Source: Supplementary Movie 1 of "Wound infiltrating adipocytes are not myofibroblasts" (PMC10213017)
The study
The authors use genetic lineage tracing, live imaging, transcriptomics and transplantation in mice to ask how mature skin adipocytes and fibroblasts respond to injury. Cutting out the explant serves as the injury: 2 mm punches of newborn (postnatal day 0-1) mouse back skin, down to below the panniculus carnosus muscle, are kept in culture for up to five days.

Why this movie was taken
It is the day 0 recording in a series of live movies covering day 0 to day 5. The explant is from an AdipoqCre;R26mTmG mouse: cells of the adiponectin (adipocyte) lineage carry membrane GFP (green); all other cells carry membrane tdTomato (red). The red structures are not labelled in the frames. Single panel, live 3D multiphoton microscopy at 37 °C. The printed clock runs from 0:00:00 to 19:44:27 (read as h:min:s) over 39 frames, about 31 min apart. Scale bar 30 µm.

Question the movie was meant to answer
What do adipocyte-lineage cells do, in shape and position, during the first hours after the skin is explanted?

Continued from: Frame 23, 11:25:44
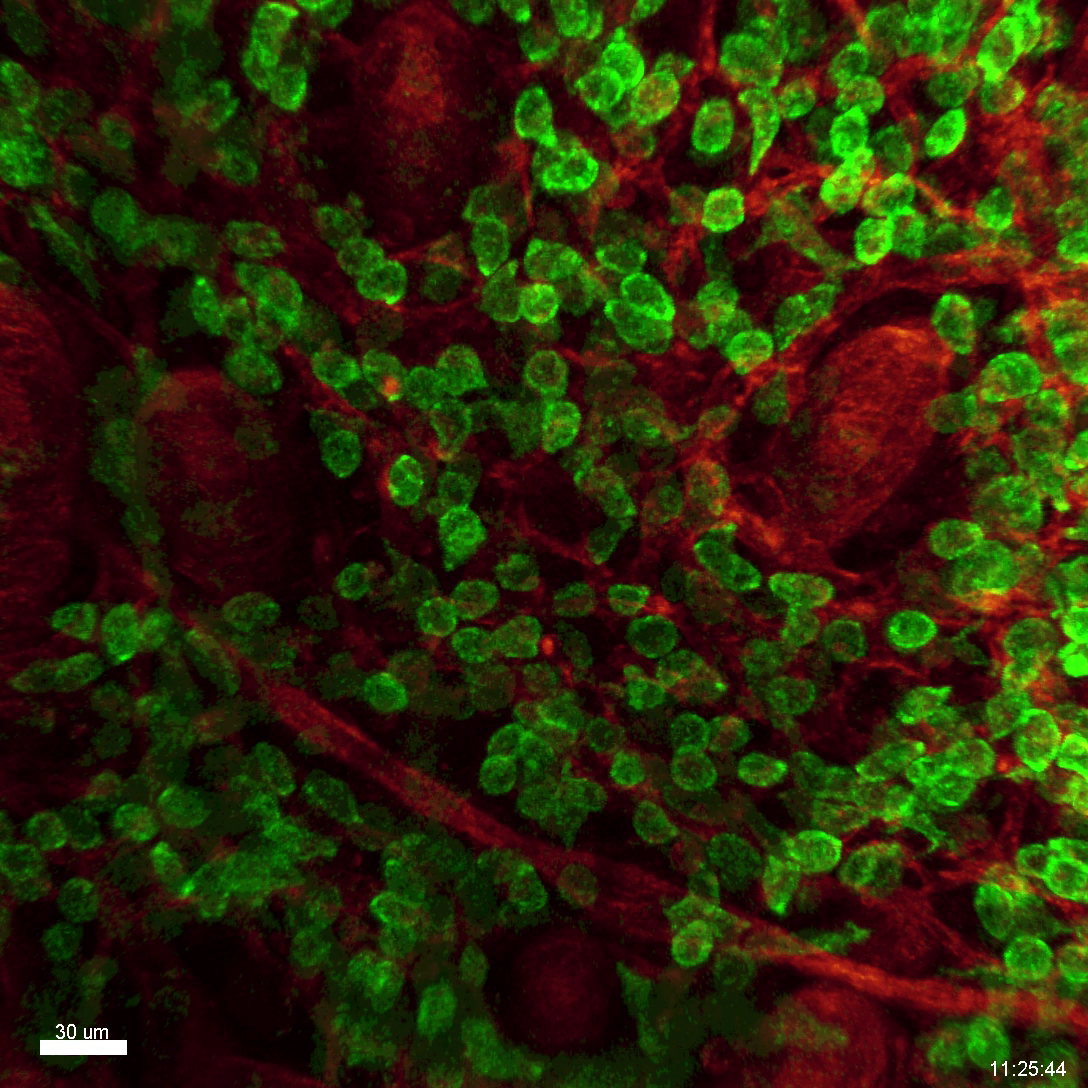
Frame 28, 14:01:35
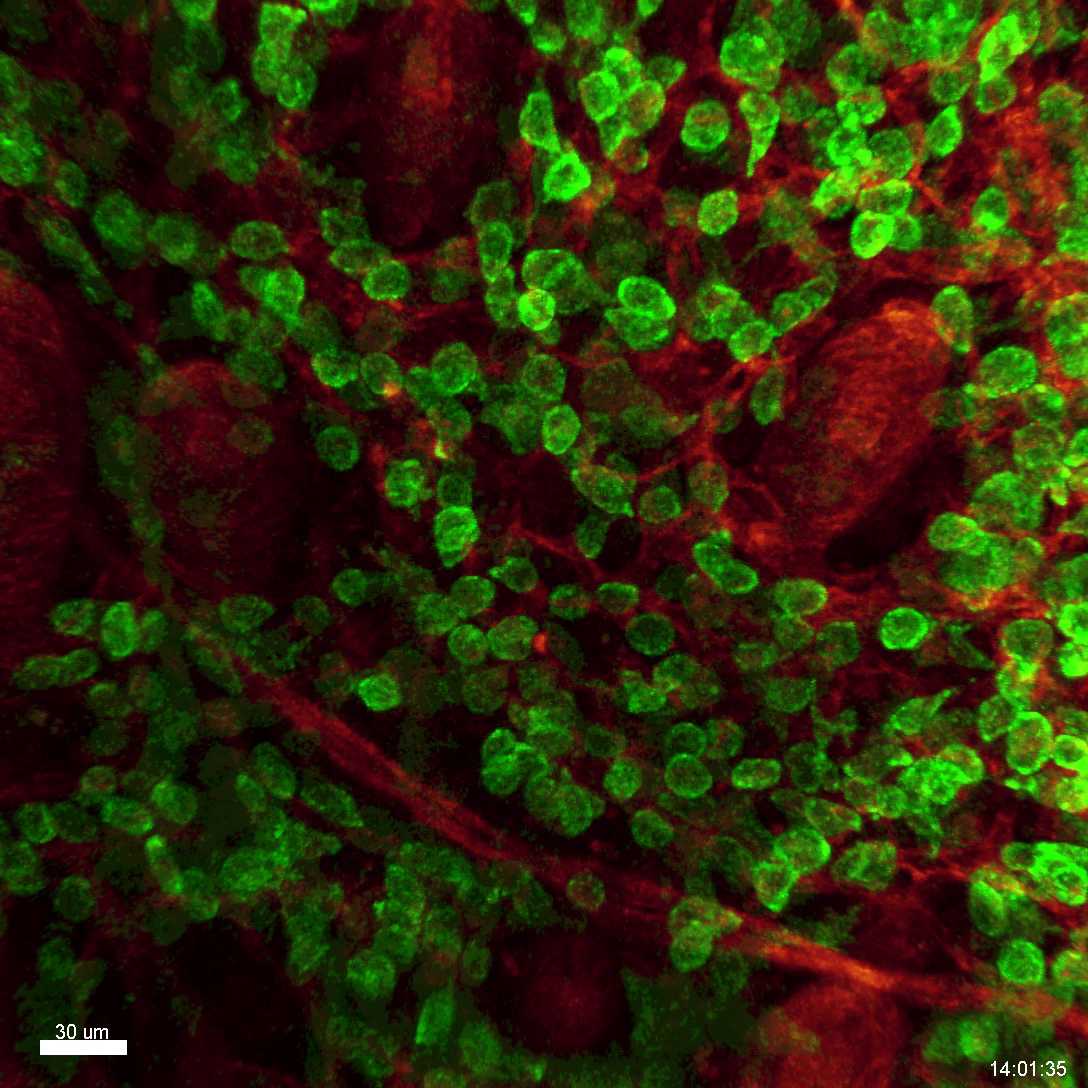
The adipocyte lineage remains resident at fourteen hours, while protrusion begins in scattered cells. Beside the dense lower-right cluster, thin branched GFP-positive processes appear over the last hour and a half and change form between time points. Beside the upper follicle, faint, irregular GFP-positive material emerges near a tdTomato-positive strand. Both fit actin-driven extension, though deeper cells coming into view could contribute. Just below, an oval GFP cell becomes narrow and tapers toward its lower neighbour, which becomes more compact with a brighter edge; contraction or tilting could produce this, and neither cell passes the other.

The dim, angular cell above the vessel-like tube keeps its points, and a broad, faint GFP profile with a pointed end becomes clearer between the central cells and the right-hand follicle; spreading is not established. The tapered cell near the upper vessels stays unchanged.

A few fine tdTomato strands beside that follicle remain distinct, but the central meshwork continues to break into short pieces and haze. Because neighbouring GFP outlines stay readable, real loss of capillaries or stromal processes is likelier than a focus change alone. Shared shifts of roughly 1–4 µm include a narrowing of the tissue by about 2% since 8:49 along the axis between the side follicles, suggesting slow contraction of the explant rather than migration.

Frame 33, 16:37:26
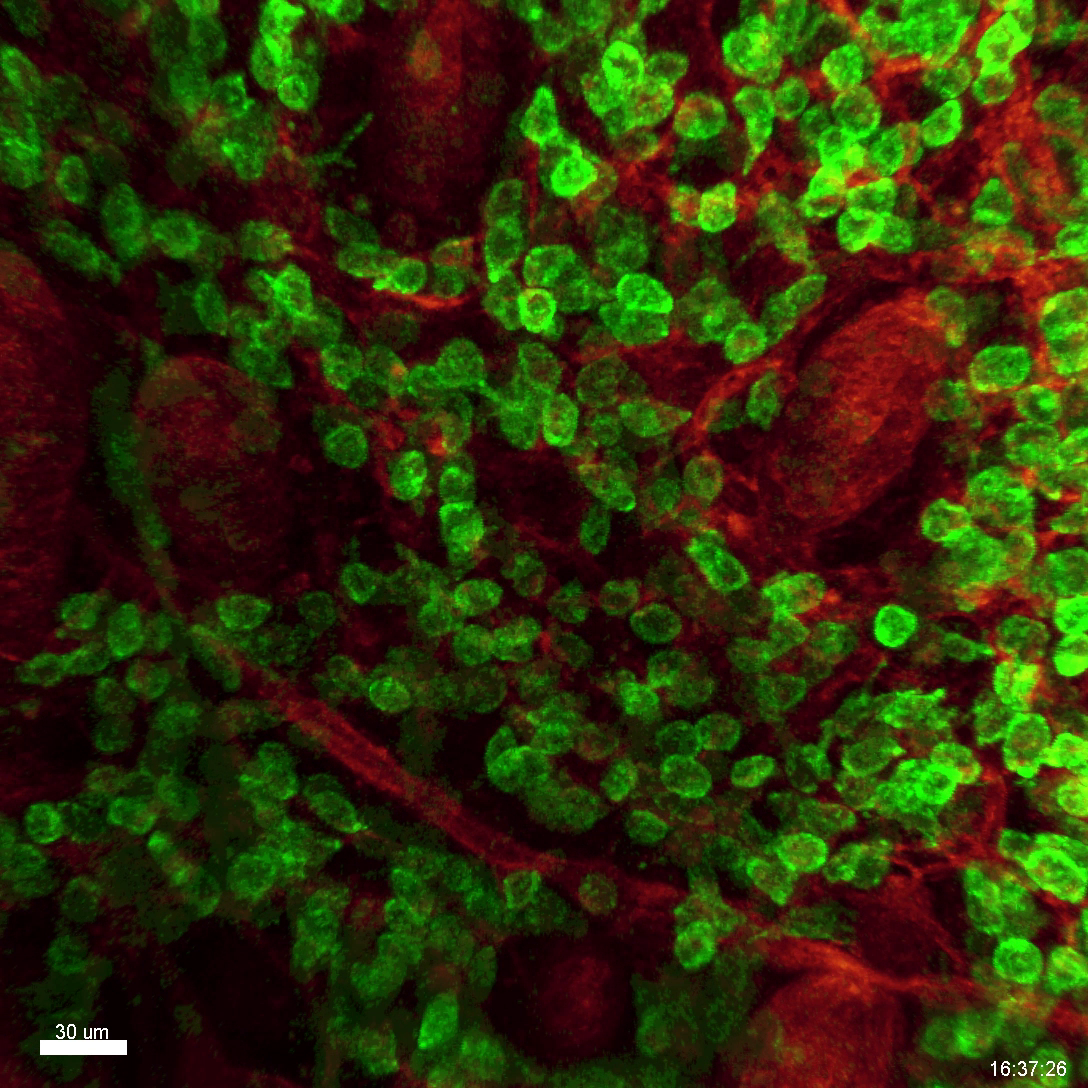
Protrusion is becoming a clearer part of this lineage's behaviour, though its cells still hold their ground. Beside the upper follicle, the earlier faint material becomes a distinct, branched GFP-positive process within the first half hour and lasts for about two hours, its branches changing until it is a nearly straight strand. A focus shift could have brought it into view, but the continuing rearrangement favours an actively remodelled, probably actin-driven extension; its parent cell cannot be identified.

Beside the right-hand follicle, a dim GFP cell puts out a thin tail that is gone within the last half hour, another reversible excursion. More cells elsewhere look angular, and those in the dense lower-right cluster have ragged edges, continuing the branched processes seen there earlier.

The broad, faint profile near that follicle now has a sharper, teardrop outline, making a change of focus likelier than spreading. The total GFP signal rises by about an eighth and that of individual cells by less, without obvious influx, so greater overlap, brighter reporter or a change in depth may contribute. The central tdTomato meshwork has mostly lost its pattern. The lower cell of the stacked pair keeps its place and shared shifts are about 1–3 µm, so protrusion is not yet producing visible migration.

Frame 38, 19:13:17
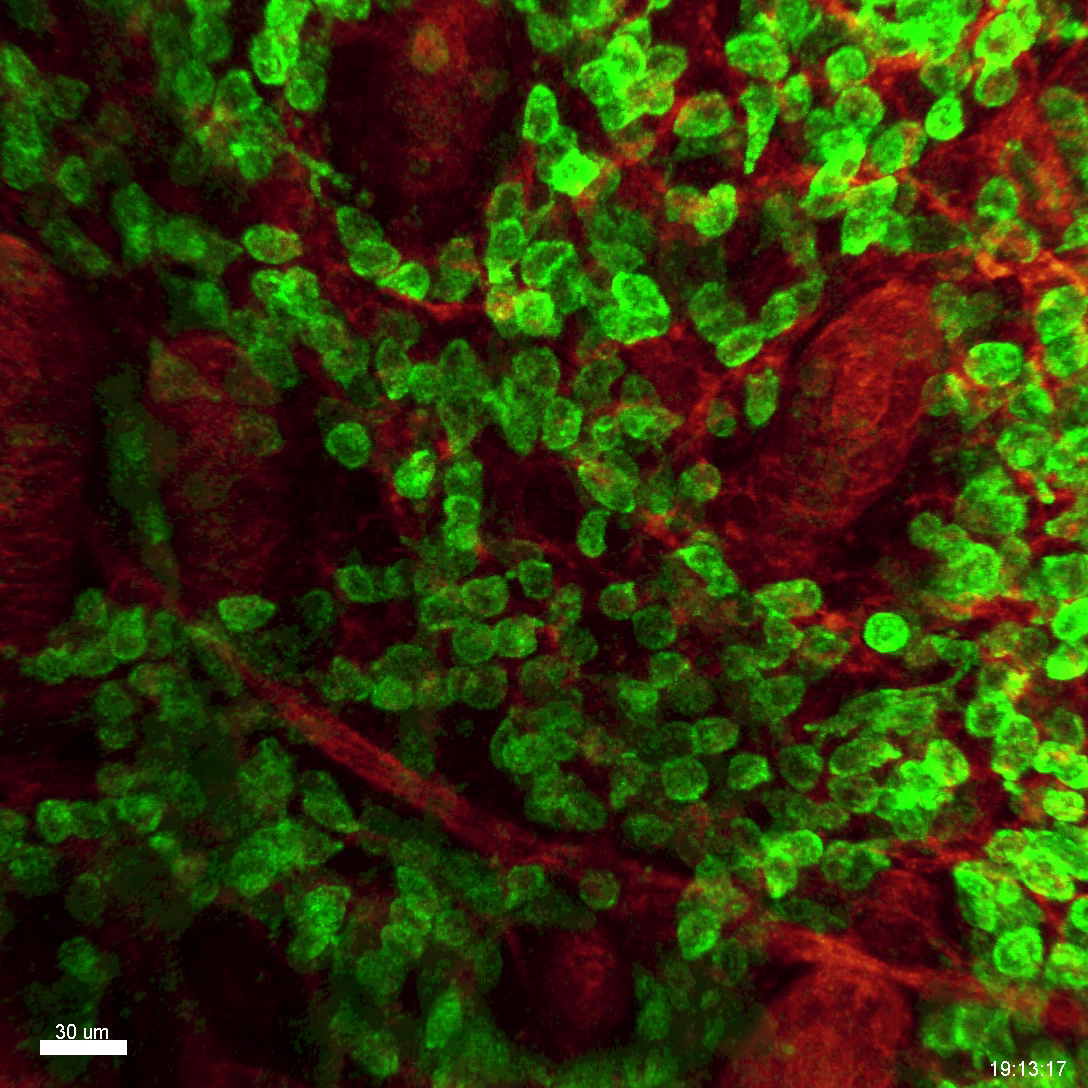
A patch of the adipocyte lineage is now making its most directed shape change so far. In the dense lower-right cluster, ragged GFP-positive edges first send out short, changing points, then over the last hour align into a long, flattened form that tapers toward the spindle-shaped cell beside the bright round one. This sequence suggests that exploratory, probably actin-driven protrusions give way to polarised elongation. Overlapping cells could exaggerate its length, and either cell could own the thin link between them. Most nearby rounded cells hold their shapes, so tissue stretching is a less likely cause.

Beside the upper follicle, the thin process breaks into a less regular clump, then returns as a beaded strand at a new angle, so it is dynamic or has been replaced by another. The tapered cell near the upper vessels still ends in the same narrow point, so its taper is a lasting shape rather than part of this activity.

Most of the lineage remains rounded and among the same neighbours, while the GFP signal per cell keeps rising, which may reflect reporter accumulation or more overlap as the tissue slowly narrows. Elongation at nineteen hours is therefore still local, without visible sustained migration, and its link to injury remains untested.

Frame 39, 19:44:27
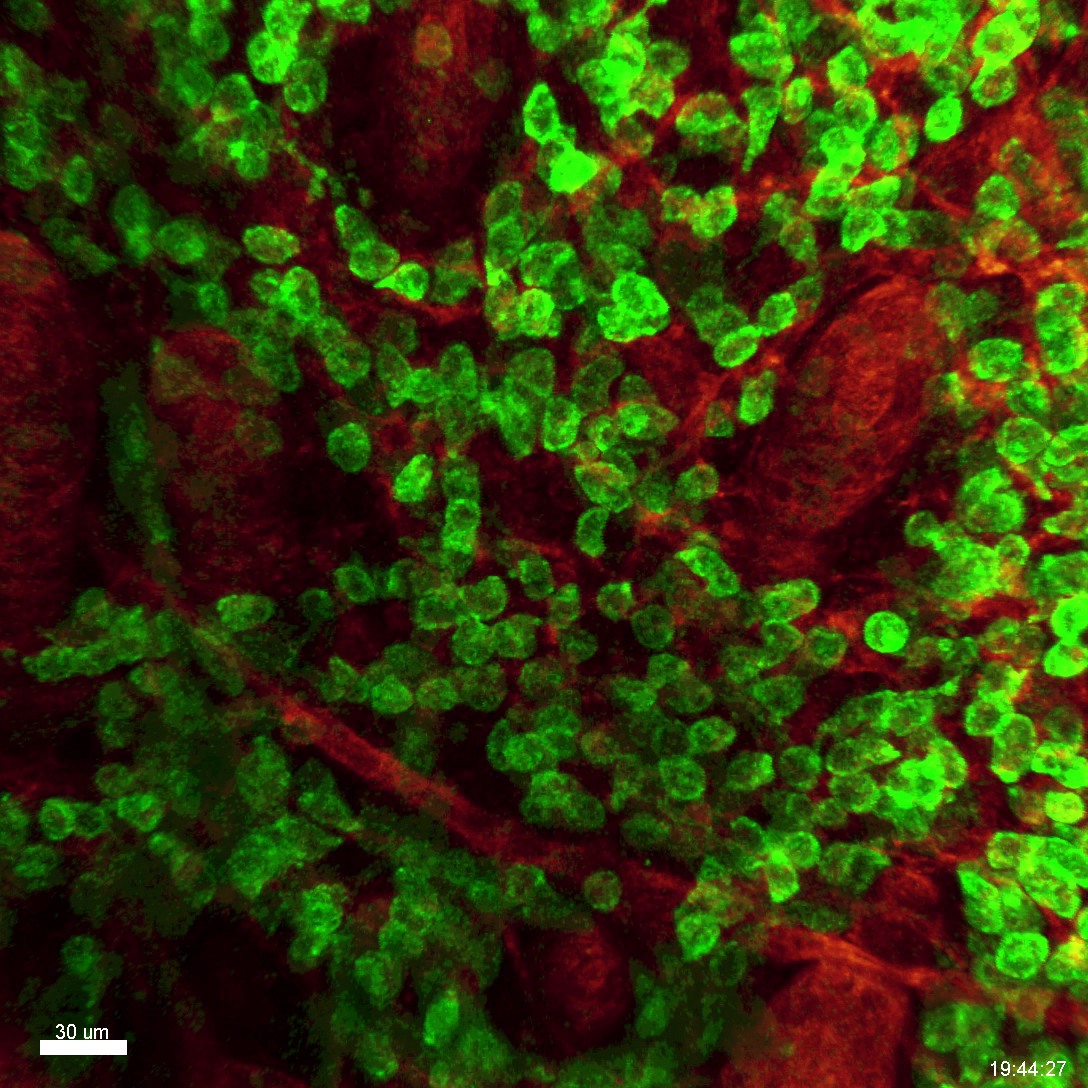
The adipocyte lineage ends this recording still resident, and its most directed-looking elongation largely holds for another half hour. In the dense lower-right cluster, the long flattened outline, roughly 50 µm from end to end, still tapers toward the spindle-shaped neighbour and now ends in a bright bead. Its thin link to that neighbour has gone and its opposite tip has drawn in, so the ends are being remodelled while the body stays extended. Rounded outlines show through it, so more than one overlapping cell probably contributes to its length.

Near the left-hand end of the long vessel-like tube, GFP-positive ovals blend into one elongated, ragged profile, more probably overlap than spreading because they have looked merged before. Beside the upper follicle, the beaded process persists in a shorter, clumpier form, and the tapered cell near the upper vessels keeps its taper.

Over nearly twenty hours, then, most cells stay rounded among the same neighbours, usually shifting by less than one cell diameter relative to them, while a few remodel their edges, often reversibly and probably through actin. The fine tdTomato meshwork has largely lost its pattern around them. Sustained migration is not visible on day 0; whether this activity precedes later movement needs the following days.

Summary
Newborn skin fat is a tissue of small, immature-looking adipocytes packed among tdTomato-positive stroma, presumed vessels and hair follicles. At this age many lower dermal cells hold only small lipid droplets or none [PMC3608551]. GFP marks adipocyte ancestry permanently, so it reports where these cells and their descendants are, not whether they still store lipid. Excision removes blood flow and tissue tension.

At 0:00:00 most GFP cells are rounded or oval, with a tapered minority. During the first half hour, cells and stroma are carried together by 6–9 µm, probably as the explant settles or the stage drifts; shared movement is smaller by 3:38. One central cell grows a bent tail by 6:14 and draws it back to a blunt tip within the next half hour. From about 12:30, branched processes appear beside the dense lower-right cluster, and from 14:33 a branched process forms beside the upper follicle, becoming a nearly straight strand by 16:37. A long, flattened form in the cluster at 19:13 is still extended at 19:44, with its ends remodelled. Probably actin-driven, this activity becomes more frequent in the second half but remains scattered, and most cells stay rounded. Meanwhile the fine tdTomato meshwork fades, the tissue narrows by about 4–5% along one axis after 8:49, and GFP brightens, mostly after 14 hours.

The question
The movie answers this partly. During the first twenty hours, adipocyte-lineage cells mostly remain rounded and among the same neighbours, while a few change outline or extend processes, more of them after about 12 hours. Position is the better-supported half: cells that can be followed end within about 4–5 µm (median) and at most about 15 µm of where their neighbours' movement would carry them, and I saw no sustained migration. Shape is less certain. The tail, its rapid retraction and the changing branches suggest real protrusion, but depth shifts and overlapping cells can mimic it. In the study's day 1 recording, many lineage cells are already long and branched, so these processes may be early steps toward that form, though the same cells were not followed. Without an uninjured comparison or lipid stain, the movie cannot attribute these changes to injury or show loss of adipocyte character.

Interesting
The fine tdTomato-positive meshwork among the central GFP cells is clear through about 6 hours, weakens by 11:25 and is largely indistinct by 16:37, its contrast around cells roughly halved by the end. Follicle texture stays sharp and GFP cells remain outlined, so focus alone is unlikely. Unperfused capillaries might be regressing or stromal cells retracting; I am moderately sure the pattern is lost, unsure of its cause. Endothelial and pericyte labels in full depth stacks would test it.

Protrusion is patchy: ragged edges gather in the lower-right cluster and a process forms beside the upper follicle, while nearby cells stay rounded. Local signals, or differences in maturity, might set which cells respond. I am moderately sure of the patchiness, unsure of its cause. Sparse labelling with an actin reporter and lipid dye would help.

A compact, bright tdTomato-positive body stays among the central GFP cells from about 1:33 to 19:44, shrinking from roughly 7–9 to 5 µm and dimming. It could be a dying cell, a macrophage or a rounded stromal cell. Its identity is a guess; immune and death markers with tracking would distinguish these.

